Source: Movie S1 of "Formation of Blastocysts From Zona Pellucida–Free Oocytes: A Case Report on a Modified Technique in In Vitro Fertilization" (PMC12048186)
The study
The authors describe one IVF cycle of a 23-year-old woman with polycystic ovary syndrome, in which some oocytes lacked the zona pellucida (the glycoprotein coat). Intact mature oocytes (11) and zona-free oocytes (5) were injected with sperm (ICSI). The first two zona-free oocytes were injected conventionally, the next three with a gentler modified technique.

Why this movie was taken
To follow both kinds of oocyte after injection in one undisturbed dish. Transmitted light, no fluorescent markers. The 4 x 4 grid shows 16 microwells, one oocyte each; narrow wells are meant to keep blastomeres in contact. The paper does not map wells; by appearance and count, the first 11 (reading by rows) are probably intact and the last five zona-free. Primo Vision system, images every 10 min in 9 planes; printed clock 14 Nov 2021 11:49 to 19 Nov 08:19, about 116.5 h. Time since injection at the start is not given. No scale bar; oocyte cytoplasm averages about 107-111 µm across.

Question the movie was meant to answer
What happens to injected oocytes with and without a zona over about five days, and do the two groups differ in events, timing or cell contact?

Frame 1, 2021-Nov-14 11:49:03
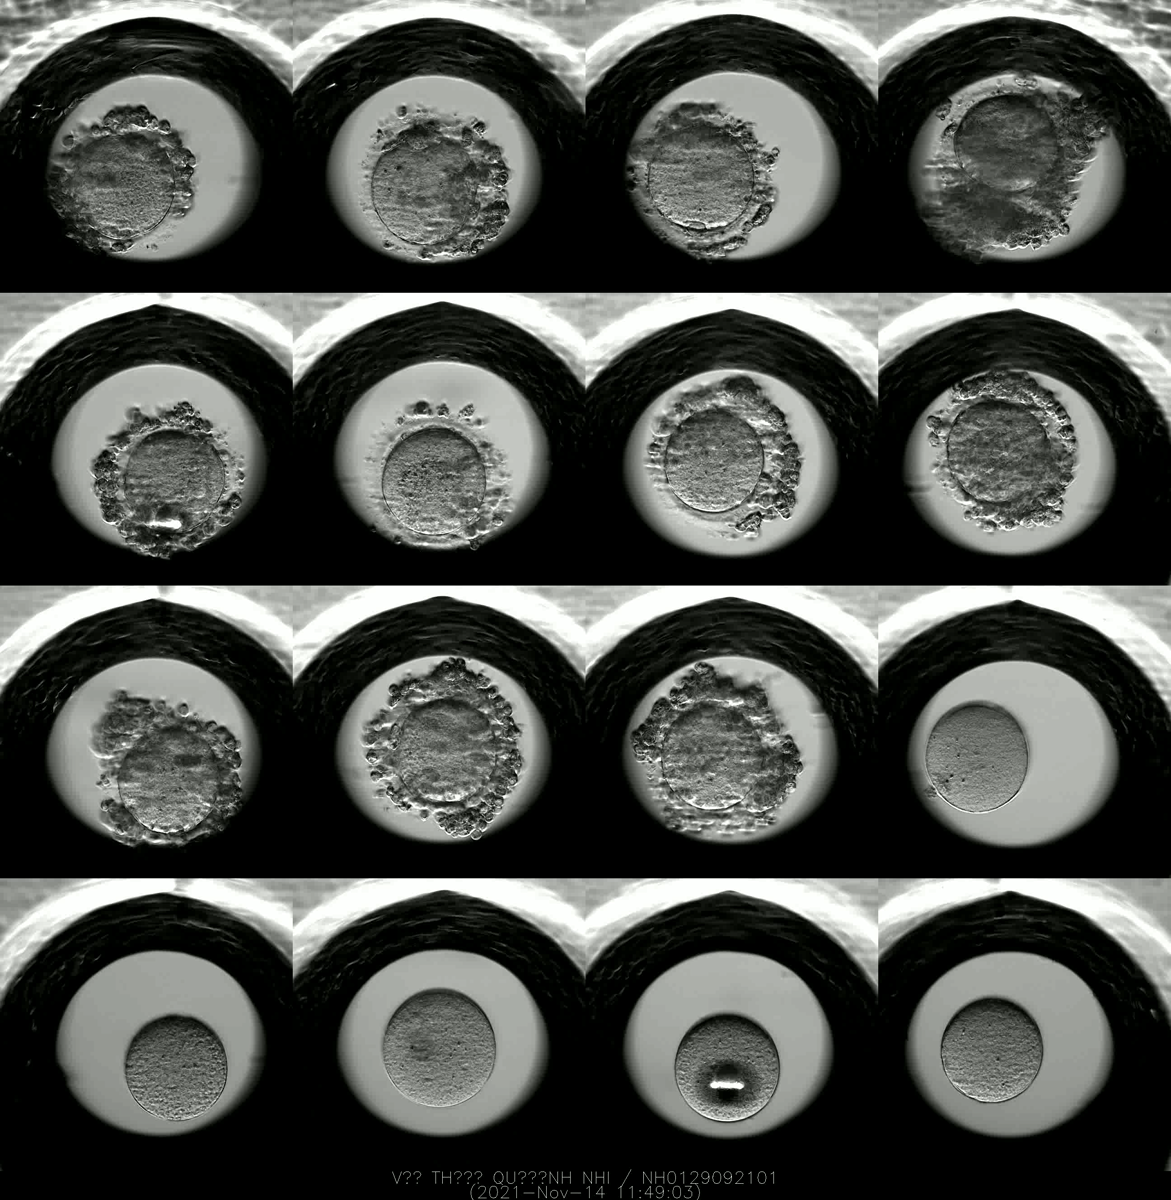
These are 16 human oocytes, each a single large cell recently injected with a sperm, so sperm binding and zona penetration have been bypassed. From other work, the sperm factor PLCζ normally sets off calcium oscillations that complete meiosis II and extrude a second polar body. Two pronuclei then form and break down, and the zygote cleaves on stored maternal products until the embryonic genome takes over, at around four to eight cells. Compaction and a blastocyst can follow by day five. The zona pellucida normally blocks extra sperm, which matters little after ICSI, and holds blastomeres together until E-cadherin adhesion tightens them. The experiment asks whether a narrow well can replace that support.

All 16 are still undivided, and I cannot make out pronuclei or confirm polar bodies. The first 11 oocytes carry clumps of corona/cumulus cells held off the oocyte by a pale band, the zona. The last five are bare spheres bounded only by their plasma membrane, with no adhering cells, probably because the zona is what anchors cumulus cells. The second, fourth and fifth bare oocytes look smooth, round and evenly granular, which suggests membranes that resealed after injection. The first bears a small rough patch at one edge, and the third is slightly larger and paler, so the health of these two is doubtful. Activation cannot yet be judged. The attached cells partly hide the intact group, making early events harder to score there.

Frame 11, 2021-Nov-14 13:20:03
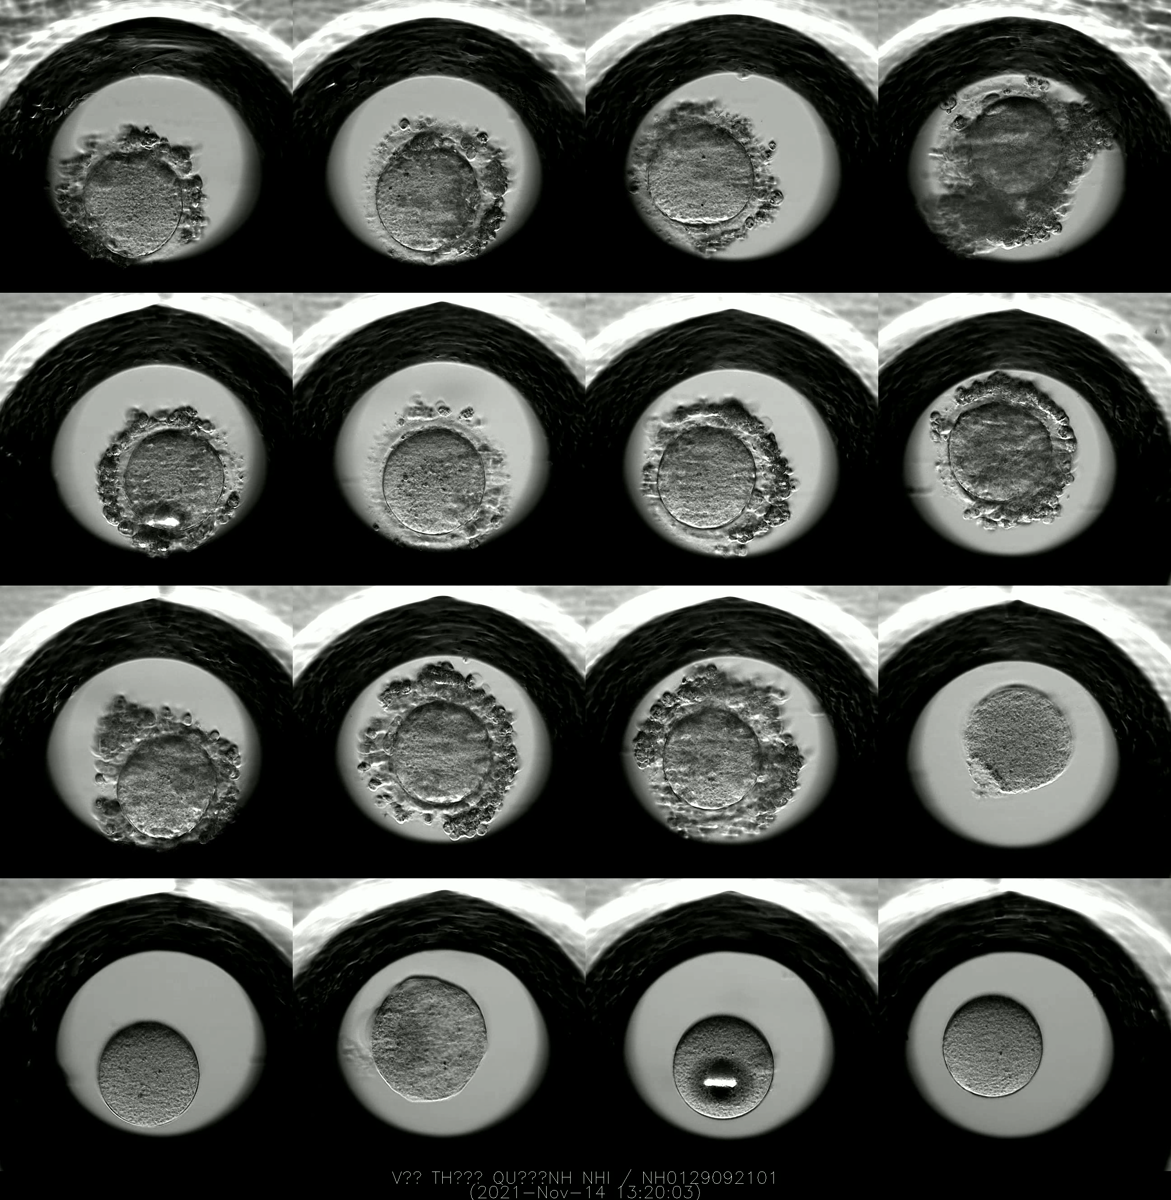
The plasma membrane of the first zona-free oocyte has failed. The small rough patch present at its edge from the start grew more ragged by 12:20; by 12:38 the smooth, sharp outline was gone, leaving a coarse, rough-edged mass with cytoplasm trailing out at that same patch, little changed since. The breach is therefore probably local, perhaps an unsealed injection wound, with calcium entry overwhelming membrane repair and cortical actin. With no zona, nothing confines the spilled cytoplasm.

The third zona-free oocyte swells before it leaks: its diameter grows by about 15% between 11:49 and 12:58, roughly half as much volume again, while the fifth keeps its size. It then gains an uneven outline and a pale bulge with strands on one side by 13:20. Water entry through a leaky membrane is the likely cause, so it is probably lysing too, more slowly than the first.

The other three bare oocytes stay round and smooth, so lacking a zona is not itself immediately lethal. The intact group remains undivided, with no clear pronuclei.

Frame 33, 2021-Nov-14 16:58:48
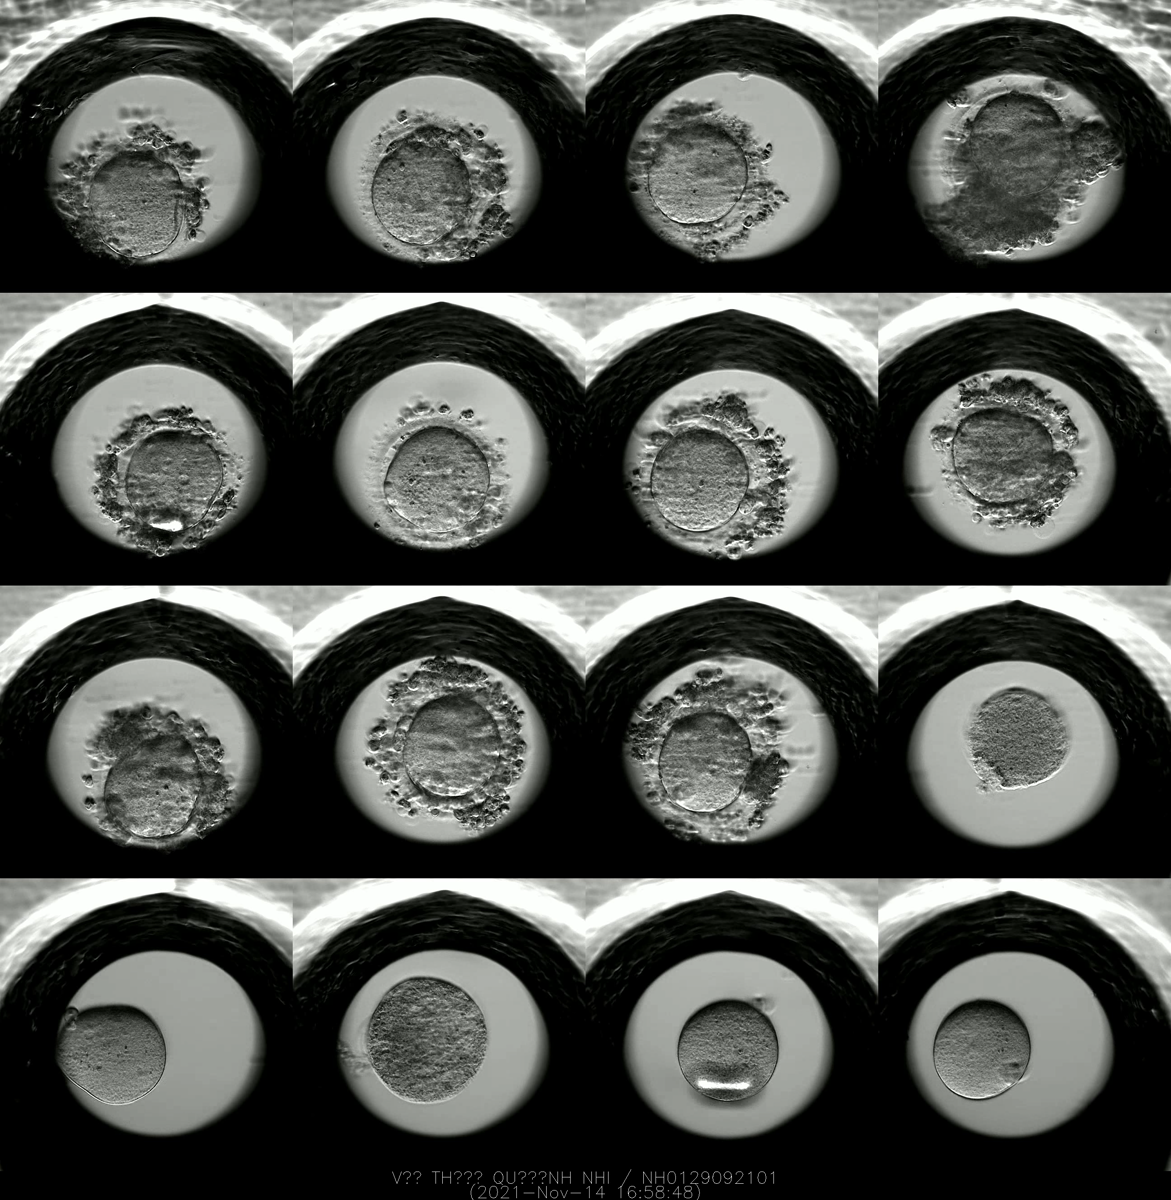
The three surviving zona-free oocytes are probably completing meiosis II, the first sign here that injection activated them. Each gains a small body at its surface: the fourth by about 13:40, then the second, seen on its face, and the fifth by about 14:00. All three are plain by 15:00. These are most likely second polar bodies, pinched off by an eccentric spindle that discards one chromatid set while keeping nearly all the cytoplasm. A lysis bleb is less likely, because each body stays small and its oocyte stays smooth and round. They remain attached without a zona, perhaps by a midbody remnant or sticky membranes; the second oocyte's body changes position as the cell probably rolls, and ends at its edge against the well wall.

The third zona-free oocyte's pale side bulge disappears by about 16:20, leaving a large, coarse, rounded cell, probably as cytoplasm fills the bulge, not through recovery. The first remains a lysed mass.

In the intact group, several oocytes change outline and show a clearer perivitelline gap, but corona cells prevent scoring polar bodies, so timing cannot be compared fairly.

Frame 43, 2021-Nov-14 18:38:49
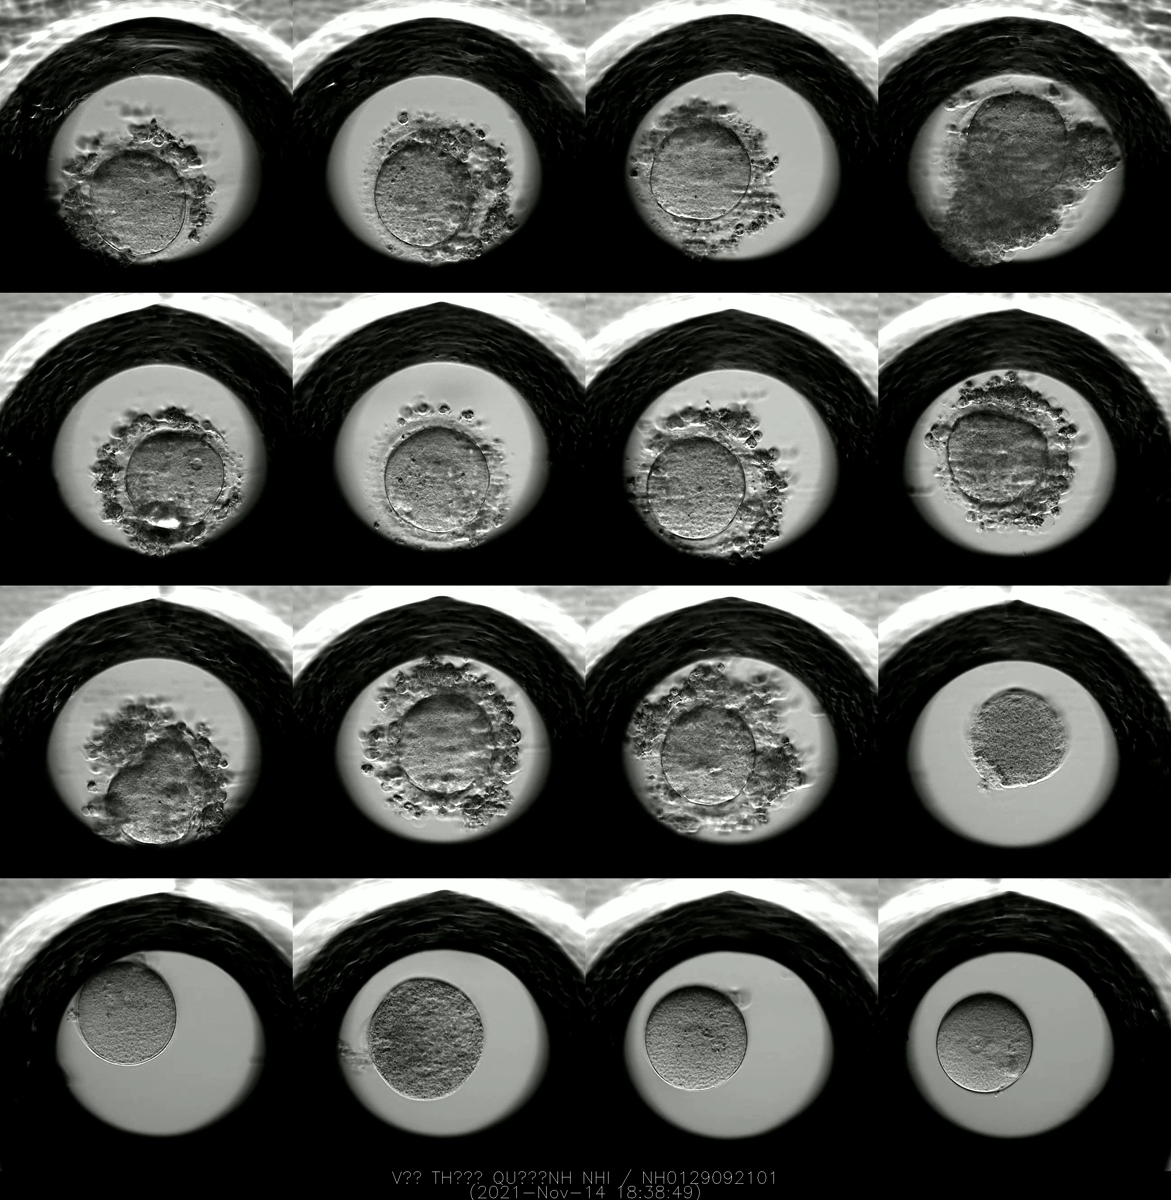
The fifth zona-free oocyte is now assembling pronuclei, the first clear sign of fertilization. A faint ring appears near its centre by about 17:40, sharpens by 18:20 and holds small internal spots, probably nucleolar precursors, by 18:38, as expected when decondensing chromatin is wrapped in a new nuclear envelope. Its neighbour is at most a faint second patch. The second oocyte shows only vague pale areas and the fourth none yet. None has divided, and I cannot confirm a pronucleus in the intact group, where the small ring in the fifth oocyte could be a vacuole.

The fourth zona-free oocyte keeps its small surface body as it drifts, supporting a tethered polar body over loose debris. The second shifts abruptly along the well wall between about 18:20 and 18:38 while staying round and smooth. This is probably passive movement, since an oocyte has no crawling machinery and this one lacks a zona or cumulus to anchor it.

The corona/cumulus cells are also active: clumps around the fourth, ninth and eleventh intact oocytes loosen or spread, probably by adhering and migrating, and the ninth oocyte's visible outline is distorted among them. The first and third zona-free oocytes stay coarse and show no recovery.

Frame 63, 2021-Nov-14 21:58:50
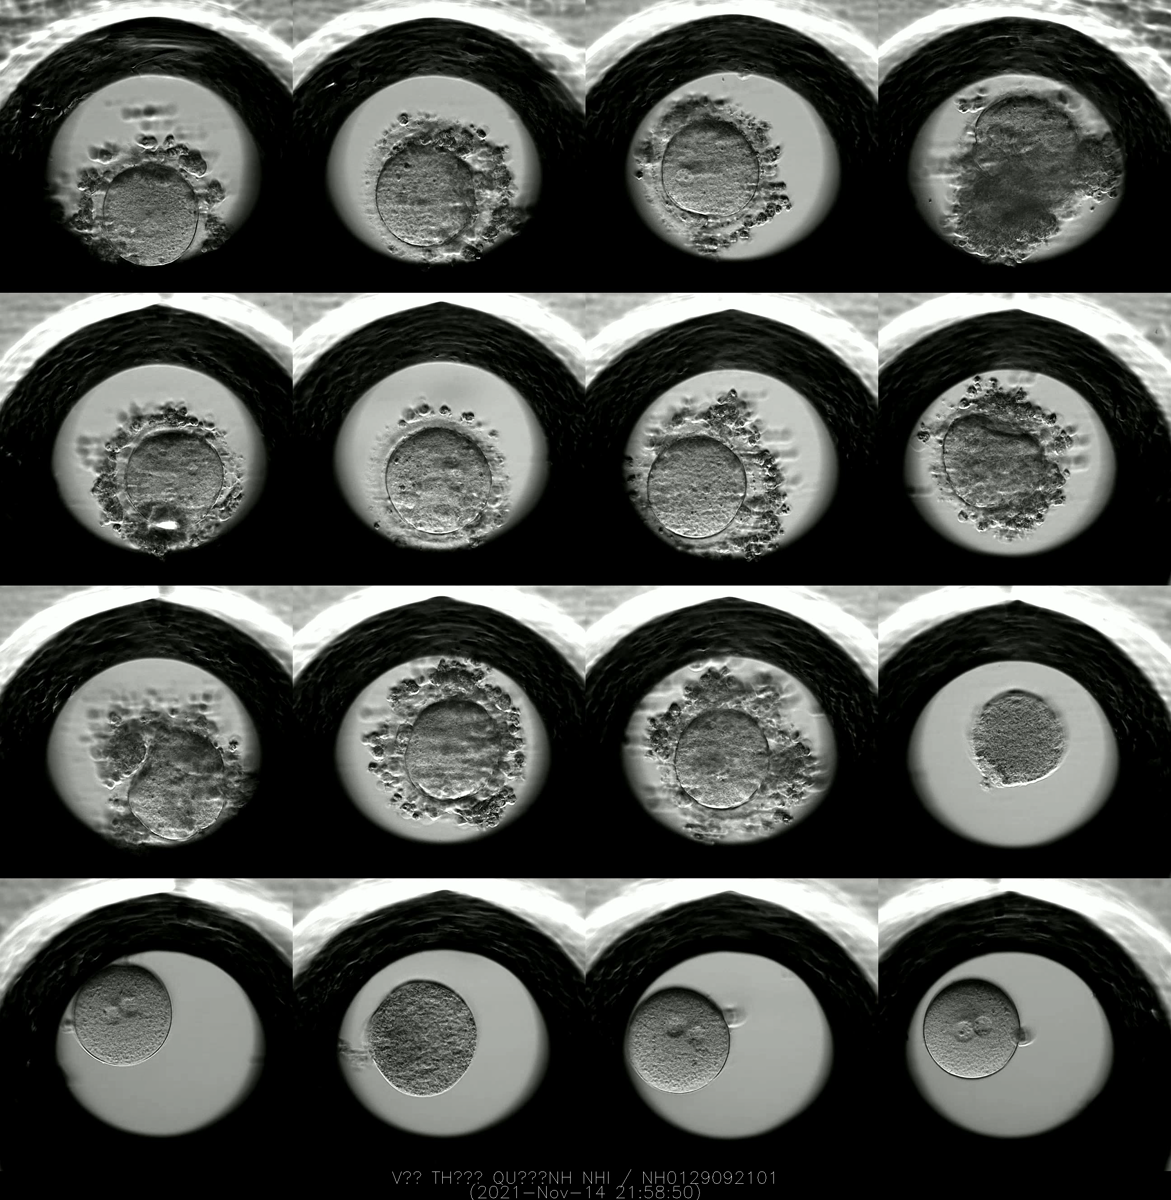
The three surviving zona-free oocytes have now probably been fertilized normally: each appears to hold two pronuclei close together near its centre. The fifth leads, its second pronucleus joining the first by about 19:00. The second has two pale areas from about 19:20 that become a plain pair by 20:40, and the fourth follows at about 21:20-22:00. With small bodies still beside the fourth and fifth, this supports meiotic completion. A membrane-bound pair with refractile spots, probably nucleolar precursors, fits pronuclei better than vacuoles.

In other human zygotes, sperm-centrosome microtubules and dynein bring the pronuclei together while DNA replicates; here I see the pairing, not the motors. Neither activation nor pronuclear assembly therefore required a zona. No pronuclei have broken down and no cell has divided.

Among intact oocytes, cumulus cells still rearrange, exposing more of the first and ninth, while the eighth's outline is indented. I cannot score pronuclei reliably there, so the apparent lead of the bare group may just be visibility. The first and third zona-free oocytes remain coarse, with no pronuclei.

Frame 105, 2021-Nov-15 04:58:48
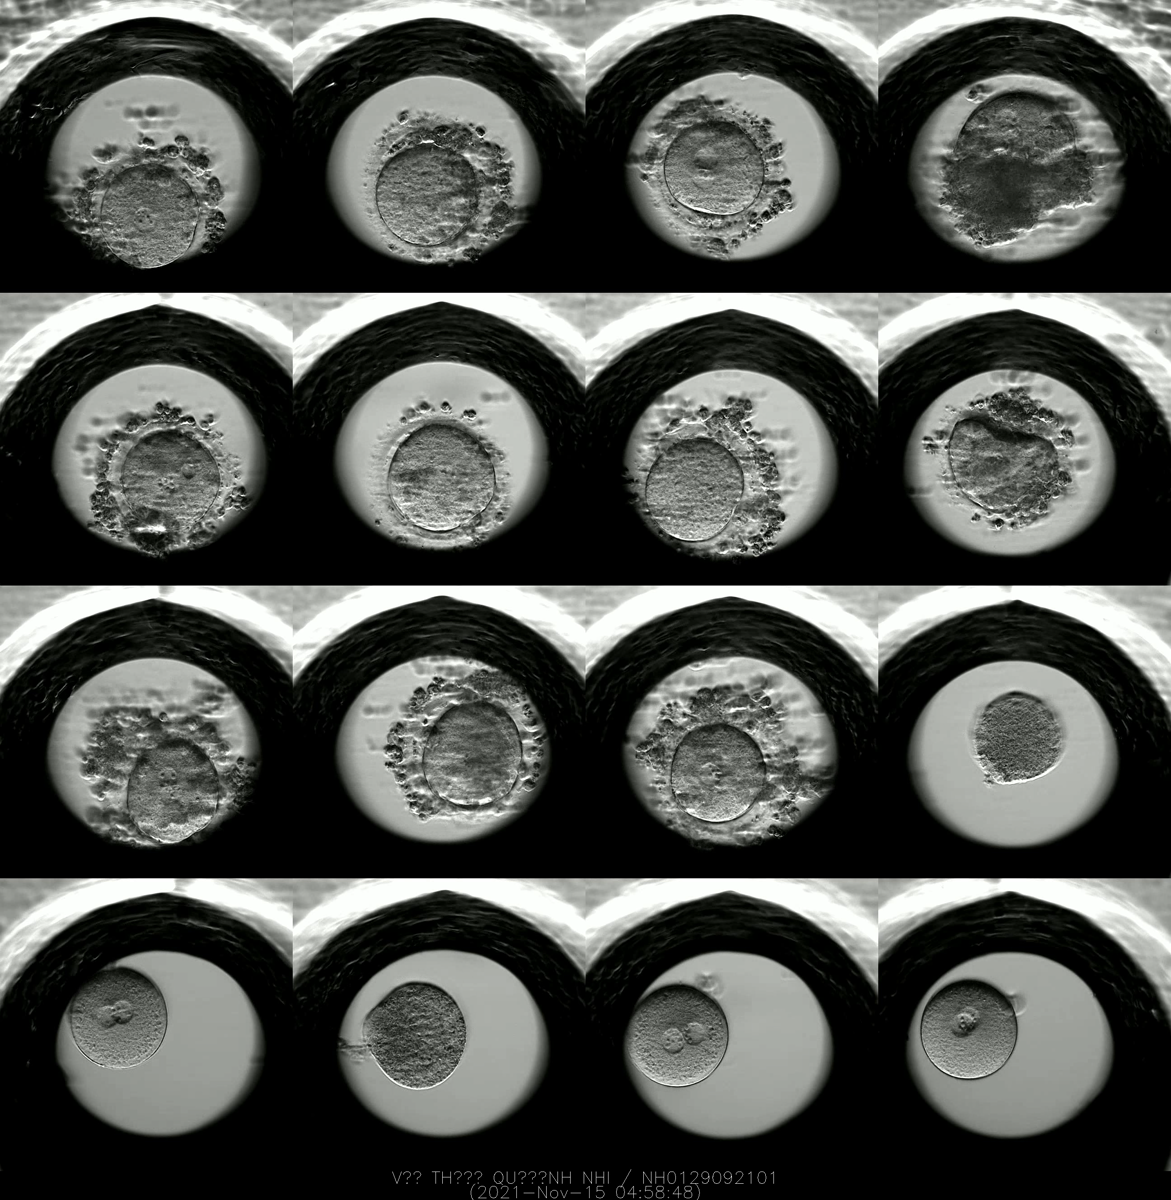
The three surviving zona-free zygotes are still in the pronuclear stage, probably finishing DNA replication and preparing for mitosis. In the fourth, the pronuclei grow and sharpen into a clear, touching pair with small internal spots, probably nucleolar precursors, as expected when nuclei import protein and chromatin decondenses. The fifth's pair now looks tighter and overlapped, probably seen end-on after turning; I cannot call it breakdown. The second keeps its pair. Small bodies shift around the surfaces of the fourth and fifth but stay beside them, consistent with tethered polar bodies on slowly rolling cells.

Intact oocytes now show central pronucleus-like rings or spots too, most clearly the third, with the fifth, ninth and eleventh suggestive. Activation is therefore probably not confined to the bare group, and its apparent lead remains uncertain. The eighth's indentation deepens into a collapsed, folded outline, suggesting failing volume control or membrane integrity. The lysed zona-free cells remain coarse. No cell has divided.

